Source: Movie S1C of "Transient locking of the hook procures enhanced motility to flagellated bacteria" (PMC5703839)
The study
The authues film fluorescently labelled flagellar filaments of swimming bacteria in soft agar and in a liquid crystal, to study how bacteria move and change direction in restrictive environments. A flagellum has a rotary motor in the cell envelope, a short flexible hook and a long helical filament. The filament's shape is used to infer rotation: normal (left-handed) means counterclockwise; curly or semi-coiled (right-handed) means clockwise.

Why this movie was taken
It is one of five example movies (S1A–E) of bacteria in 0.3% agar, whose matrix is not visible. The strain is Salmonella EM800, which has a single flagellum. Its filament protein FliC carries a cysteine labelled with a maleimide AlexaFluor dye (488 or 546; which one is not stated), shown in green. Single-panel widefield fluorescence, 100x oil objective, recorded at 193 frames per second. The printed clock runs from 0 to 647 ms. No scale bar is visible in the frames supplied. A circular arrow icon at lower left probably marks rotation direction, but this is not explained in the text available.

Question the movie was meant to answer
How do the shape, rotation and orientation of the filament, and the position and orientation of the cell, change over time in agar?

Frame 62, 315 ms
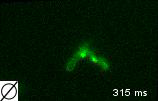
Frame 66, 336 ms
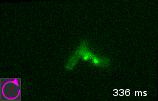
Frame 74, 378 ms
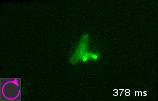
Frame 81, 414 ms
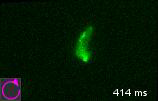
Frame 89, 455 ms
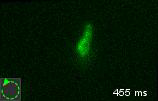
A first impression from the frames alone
The coil stays put while the body advances, as if the filament screws through a fixed track. Seen: from about 347 to 420 ms the body slides along its long axis by about half a body length, while the inner bright spot hardly moves. The outer reach shortens over the same time and the outer spot merges inward. Established: a helix turning in place shows travelling waves, whereas a helix corkscrewing without slip through a rigid track keeps its shape fixed in space while its material slides along and its far end retreats. Inference: the clockwise coil may thread a nearly fixed path in the agar, so that motor turns become body displacement with little slip. This differs from ordinary viscous thrust and would help explain near free-swimming speed straight out of a trap. The spot spacing (about 0.6 of the earlier wavelength, about 0.3 body length) would then need only roughly 20 turns per second. Against a perfectly fixed track, the outer spot swings around the inner one. Elastic recoil or a passive anchor also remains possible.

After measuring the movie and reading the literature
Cell slides away while filament turn stays put
In one escape, a trapped bacterium slides forward by about half its length while a bright turn in its tail filament stays in one place and the tail's far part appears to be drawn in past that point, though whether the tail screws through the gel was not tested.

The decisive tests are missing. No points are marked on the filament, the agar is invisible, the filament's turning rate could not be measured, and none of the movies I opened lacks a matrix. The one timing test I could run went against the idea: over three-frame steps, distal light and body advance do not match (r = -0.38). The rest concerns one event in one cell.

What is seen is solid. After its motor switches to clockwise, a trapped single-flagellum Salmonella slides about half a body length in 83 ms. Its upper tip moves 16.4 px and its lower end about 15.7 px, while the inner bright spot on the filament stays within about 0.4 px. The outer reach draws in by 17 px. The outer spot is steady only to frame 70, then swings and merges, so the coil as a whole is not fixed.

To ask where the filament goes, I followed the light. Outer-side fluorescence falls from 18,022 to 1,810, and light beside the upper body exceeds bare body by 13,700 at the end against 1,200 at the start, with a steady total. A simple anchor is therefore unlikely; the filament appears to pass the fixed point toward the body. But the gain covers only about 77% of the loss, it assumes a constant body brightness, and the spot is clipped in many frames. The coil flickers less than the earlier rotating filament from one frame to the next, but hardly less over two frames, so flicker does not settle rotation.

Other movies do not clearly repeat it. Of five opened, S1E resembles it by eye. In S1A the coil swings as one piece, and in S1B the filament draws in with the body nearly still; S1D is too blurred. In liquid crystal movie S2A the filament winds round a hairpin that travels while the base stays near still. A fixed turn is thus not automatic; that agar holds it here is only a suggestion.

The source paper already reports a clockwise proximal part, a bend, and a distal end winding up behind it. Screw-like motion of wrapped cells is known in other bacteria. What remains is the fixed position of the turn during one agar escape.

I put filament drawn past a near-fixed turn at about 60%, and no-slip screwing along an agar track at about 15%. Sparse filament marking and tracer beads would decide.

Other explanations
1. Passive anchor: pinned filament with a fixed distal part. Distal light falls 90%, so it needs the distal arm to swing away. About 0.05.
2. Projection: the coil swings or tips over the spot or body while the body slides independently. For: the outer spot does swing, a short bar reappears at x about 92 in frames 84-87, and spot clipping could hide light. Against: about 2,700 of the excess beside the upper body comes by frame 72, with the outer spot still at x 94-95. About 0.18 as main cause; probably contributes late.
3. Polymorphic conversion and coiling shorten the distal part, unrelated to body advance. For: seen in frames 57-62 and in S1B frames 156-166 without body movement. Against: should gather light at the coil rather than beside the upper body, but clipping weakens this. About 0.13.
4. Fast rotation aliased to a standstill: needs a frame-rate coincidence with little blur over 12 or more frames; exposure in agar is not stated. About 0.04.
5. Elastic recoil of agar, filament or hook gives the push: not excluded; compatible with the best explanation's geometry, so not counted in the sum.

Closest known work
Nearest: PMC5703839, the source (opened): the distal filament winds behind a bend during reversal. Same geometry. Left as new: in one agar event the turn stays fixed while the body moves, whereas in S2A the bend travels (my measurement).
PMC6299084 (opened by keyword): Shewanella putrefaciens wraps its polar filament round the body and moves screw-like, helping spread in soft agar; propulsion by screwing is better on surfaces. Same idea; differs in species and in wrapping, and the passages read do not track a fixed turn. It cites the 2017 Kuhn paper (source ref. 13), which I did not open and which may report more.
PMC12820085 (opened by keyword): Caballeronia wraps flagella like a screw thread in 1-um channels; the authors discuss lack of wrapping in Salmonella. Differs in species, device and a fluid-gap mechanism.
PMC6502825 (search abstract only): E. coli trapping in porous media, cell tracks.

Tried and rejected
Passive anchor: made unlikely by the 90% distal light loss. Bleaching or loss of focus as the cause: unlikely, total steady in frames 66-82, with the clipping caveat. Increment matching of distal light to body advance: run and came out against (r = -0.38). Lag-2 flicker: does not separate coil from rotating filament. Rotation rate: not measurable. Two body-tail measures locked on to the inner spot or background and were discarded; the tail figure is from a check. Six literature searches, open-access titles and abstracts only, gave no report of a fixed filament turn in agar.

